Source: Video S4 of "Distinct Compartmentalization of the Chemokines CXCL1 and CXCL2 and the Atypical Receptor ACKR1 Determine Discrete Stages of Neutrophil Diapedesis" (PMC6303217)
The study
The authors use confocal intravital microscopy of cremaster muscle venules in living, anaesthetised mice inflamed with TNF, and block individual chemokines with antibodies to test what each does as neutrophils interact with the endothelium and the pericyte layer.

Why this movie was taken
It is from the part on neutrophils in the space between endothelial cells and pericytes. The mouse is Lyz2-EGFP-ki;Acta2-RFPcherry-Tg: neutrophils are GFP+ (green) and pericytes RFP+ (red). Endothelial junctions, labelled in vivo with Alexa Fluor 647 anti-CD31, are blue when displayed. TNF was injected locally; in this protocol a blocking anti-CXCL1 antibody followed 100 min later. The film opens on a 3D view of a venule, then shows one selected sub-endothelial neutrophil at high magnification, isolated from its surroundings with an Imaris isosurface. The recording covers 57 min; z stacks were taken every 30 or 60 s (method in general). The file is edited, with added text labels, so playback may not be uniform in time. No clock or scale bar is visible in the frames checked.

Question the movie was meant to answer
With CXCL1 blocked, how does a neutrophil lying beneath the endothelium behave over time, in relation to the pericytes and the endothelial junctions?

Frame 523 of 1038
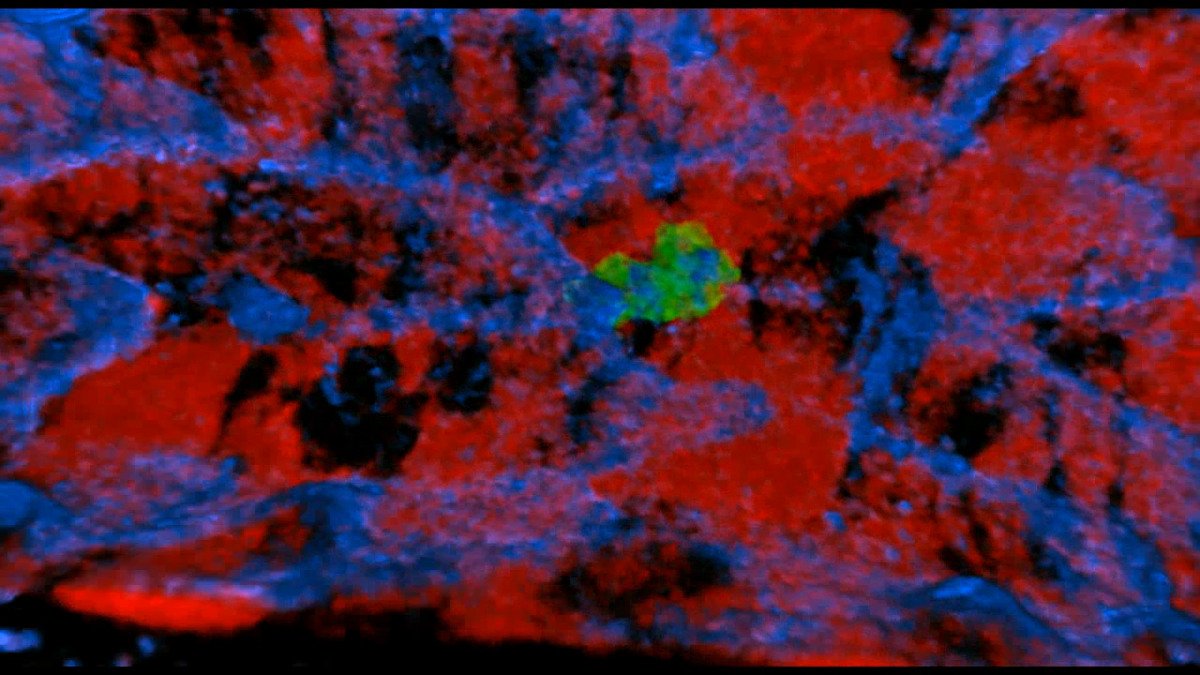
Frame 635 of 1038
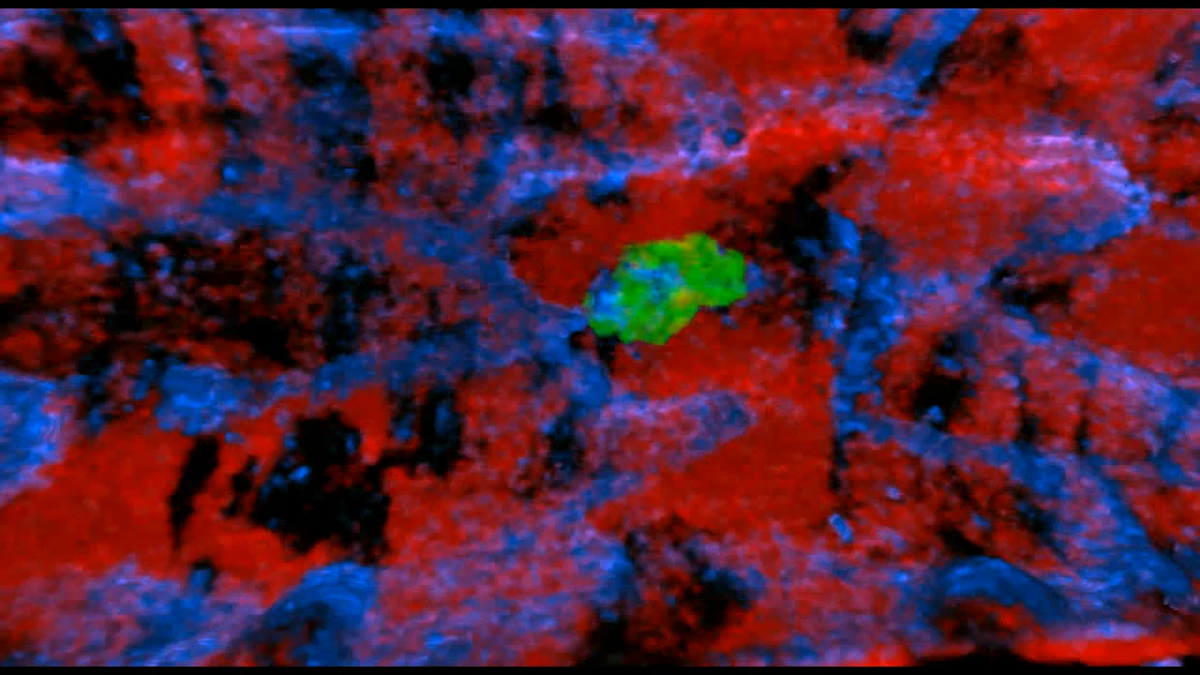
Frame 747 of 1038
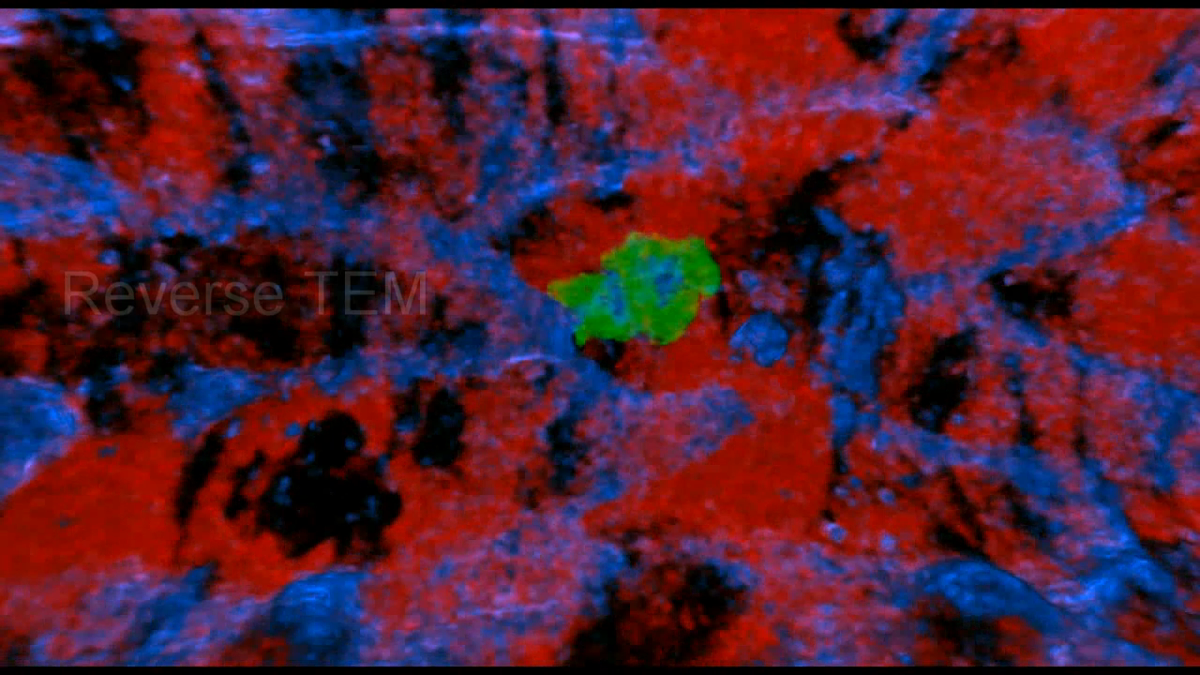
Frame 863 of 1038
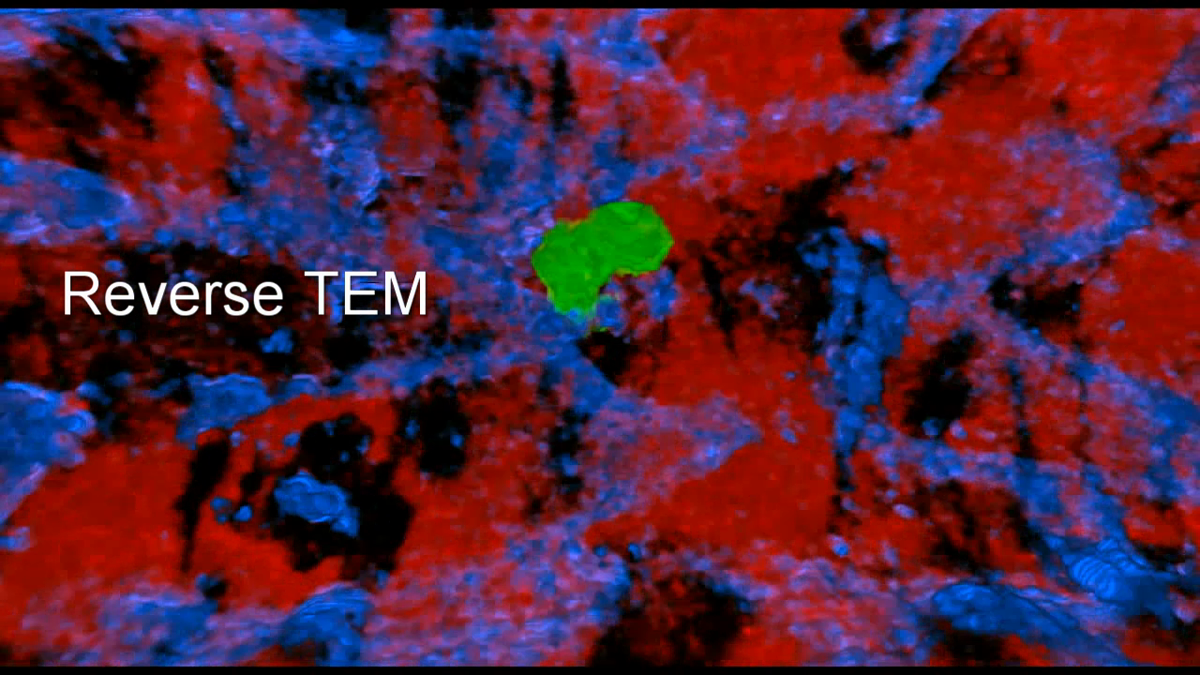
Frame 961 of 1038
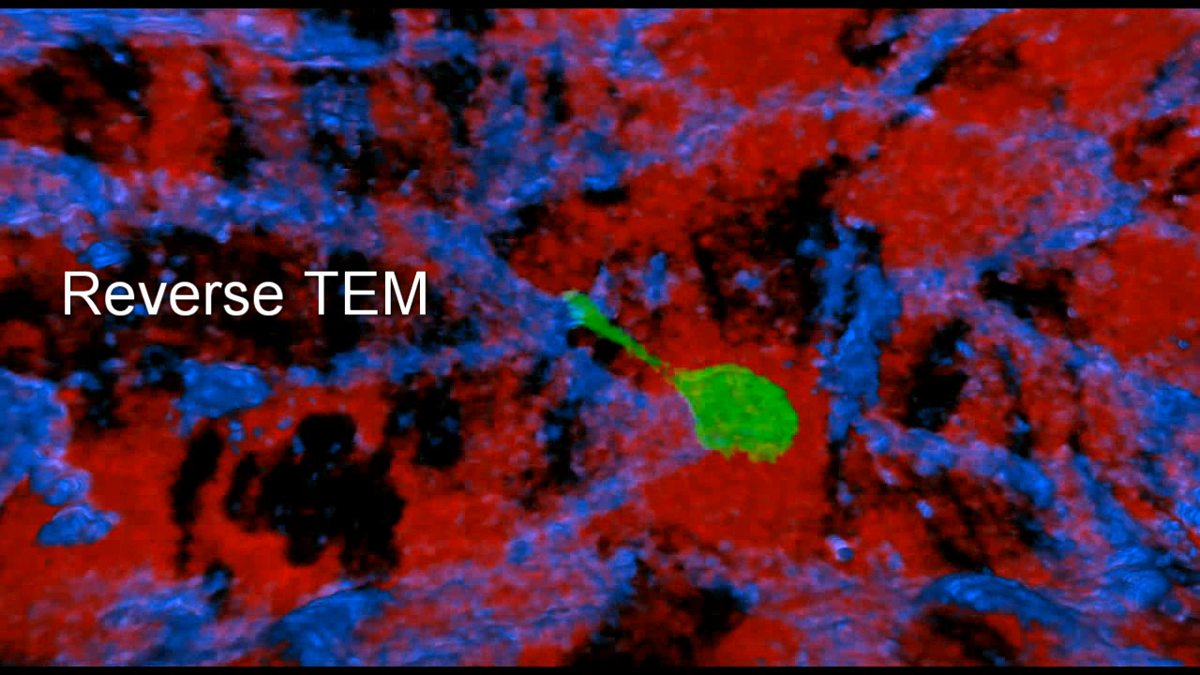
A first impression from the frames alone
The returning neutrophil leaves its rear fixed at the crossing site and draws out a tether with a slightly thickened, CD31-veiled tip. Seen: the rear narrows while the body advances about a cell length. In the last distinct volume a tether about as long as the body still ends at the corner, its middle is thinner than its tip, and CD31 streaks overlie only the tip. Known: neutrophils leaving vessels outward can trail an elongated uropod when integrins fail to release. Inference: this is the reverse-direction counterpart, with a small part of the cell still held beneath or inside the junction. It may be gripped by a closing junction or anchored by integrin. If it tore off, it would leave neutrophil material in the wall. Release is not filmed.

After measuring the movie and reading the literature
Returning neutrophil's tail stays stuck at its crossing point
One neutrophil that climbed back from the vessel wall into the bloodstream kept its rear attached close to the junction it had crossed and stretched it into a thin thread, and one related cell in another movie of the same paper is seen letting such a thread go within minutes.

What could not be tested comes first. This is one cell, its drawn-out tether exists in one volume, and the file allows no cross-section through the tip. Integrin anchoring, clamping by the junction, shedding and any effect of CXCL1 blockade are untested.

With CXCL1 blocked, a neutrophil beneath the endothelium returns to the lumen. Does its rear stay caught where it crossed? The recording breaks into 57 volumes, about one a minute. In all of the last five the rear end lies within 17 pixels of the same spot beside a CD31-rich corner while the body moves off about a cell length. Before that the pinning is not shown. A stalk about 30 pixels wide becomes a tether about as long as the body, wide distally and narrowest, 4.5-7 pixels, at the body. It is a taper rather than a knob, and a strict threshold splits it at the neck.

The harder claim is that the tip remains under the endothelium. Blue on the tip, relative to blue expected without the cell, rises from about 0.2 to 1.0 over the last four volumes and is still 0.72 after trimming the edge; the body gives 0.10 and the sub-endothelial cell 0.42-0.71. So the veil is real. Two results count against a foot left in place. The rear was almost unveiled in volumes 53-54, and the veiled remainder seen during the crossing lay about 25 pixels to the right, where the final tether is mostly uncovered. A luminal tip tucked behind the junction ridge fits at least as well. I put a buried foot at about 30%.

Video S2 supplies what S4 lacks. One neutrophil that abandons its crossing under CXCL2 blockade trails a tail to the junction; in five volumes its end lies 11, 1, 17, 48 and 170 pixels from the CD31 line, and the tail shortens with the cell. Release without tearing is thus seen in 1 of 1, with the caution that only the selected cell is displayed. It is an aborted crossing, hence a relative and not a replicate. Videos S1 and S3 contain no returning cell.

The source paper does not discuss a tail, but Figure 2G pictures one at the junction at 5 min and free at 8 min. Figure 3H stops before the S4 tether; Figure 7 and Figure S2 show none. The nearest paper, PMC13694715, finds wild-type luminal tethers in the same model, 35% at least a cell body long. What remains new is one such tether at a junction just crossed in reverse: a new setting for ordinary late rear release.

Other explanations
1) Tip luminal, beside or tucked behind a raised junction ridge in oblique view (about 60%; compatible with the main explanation). For: rear unveiled in volumes 53-54, veil appears from volume 55, tip about 25 px from the last veiled remainder. Against: the tip veil survives 4-px erosion (0.72).
2) Luminal tether pulled by flow, unrelated to the crossing (about 20%). For: such tethers occur in WT TNF venules (PMC13694715); pinning is shown only after the crossing. Against: tip close to the crossing site. Flow direction not measured.
3) Isosurface joined a separate GFP fragment (about 7%). For: faint neck, two components. Against: continuous stalk at the same place in volumes 55-56.
4) Clamping by a closing junction (about 10%): not testable here; no pore was measured around the tail.
5) Tearing that leaves neutrophil material: 0 of 1 filmed releases (S2).

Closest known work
Nearest, PMC13694715 (opened, passages): same reporter mice, TNF and cremaster. WT luminal neutrophils form 0.186 tethers per cell per hour, 35% of them at least one cell body (about 10 um) long; Gpr84-/- cells leave elongated uropods and fragments. Same: luminal tail of this length. Left as new: its position at the junction just crossed in reverse, in one cell.
PMC10431918 (opened, passages): uropod initially trapped at the outer wall in outward migration; CD31 signalling aids release. Differs: direction.
PMC8284598, PMC4504024, PMC7190919, PMC7753044: opened, passages; reverse TEM, no anchored tail in the passages read; PMC7190919 says rTEM cells rapidly detach.
PMC8230032, PMC4928115: abstracts in search only; neutrophil tethers under flow up to 20-30 um.
Hyun 2012 (title seen; not open) and Woodfin 2011 (not open).

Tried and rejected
Corrected from the first version: S2 has five distinct volumes with the tail, not six. The tip-window leftmost value of 545 in volumes 46-52 was the window edge; redone unclipped. Edge blur as the only cause of the tip veil: rejected by erosion. Drift: at most 1 px in y. Tether persisting over frames 933-1037: one held volume. Straight-line width profile missed the neck; redone along a path. 'Thickened tip': a taper, and widest some way from the start of the traced path. Body back under the endothelium because of its yellow tint: rejected, CD31 ratio 0.10.
Could not be run: xz sections, flow direction, a second reverse crossing, tether frequency, integrin block.

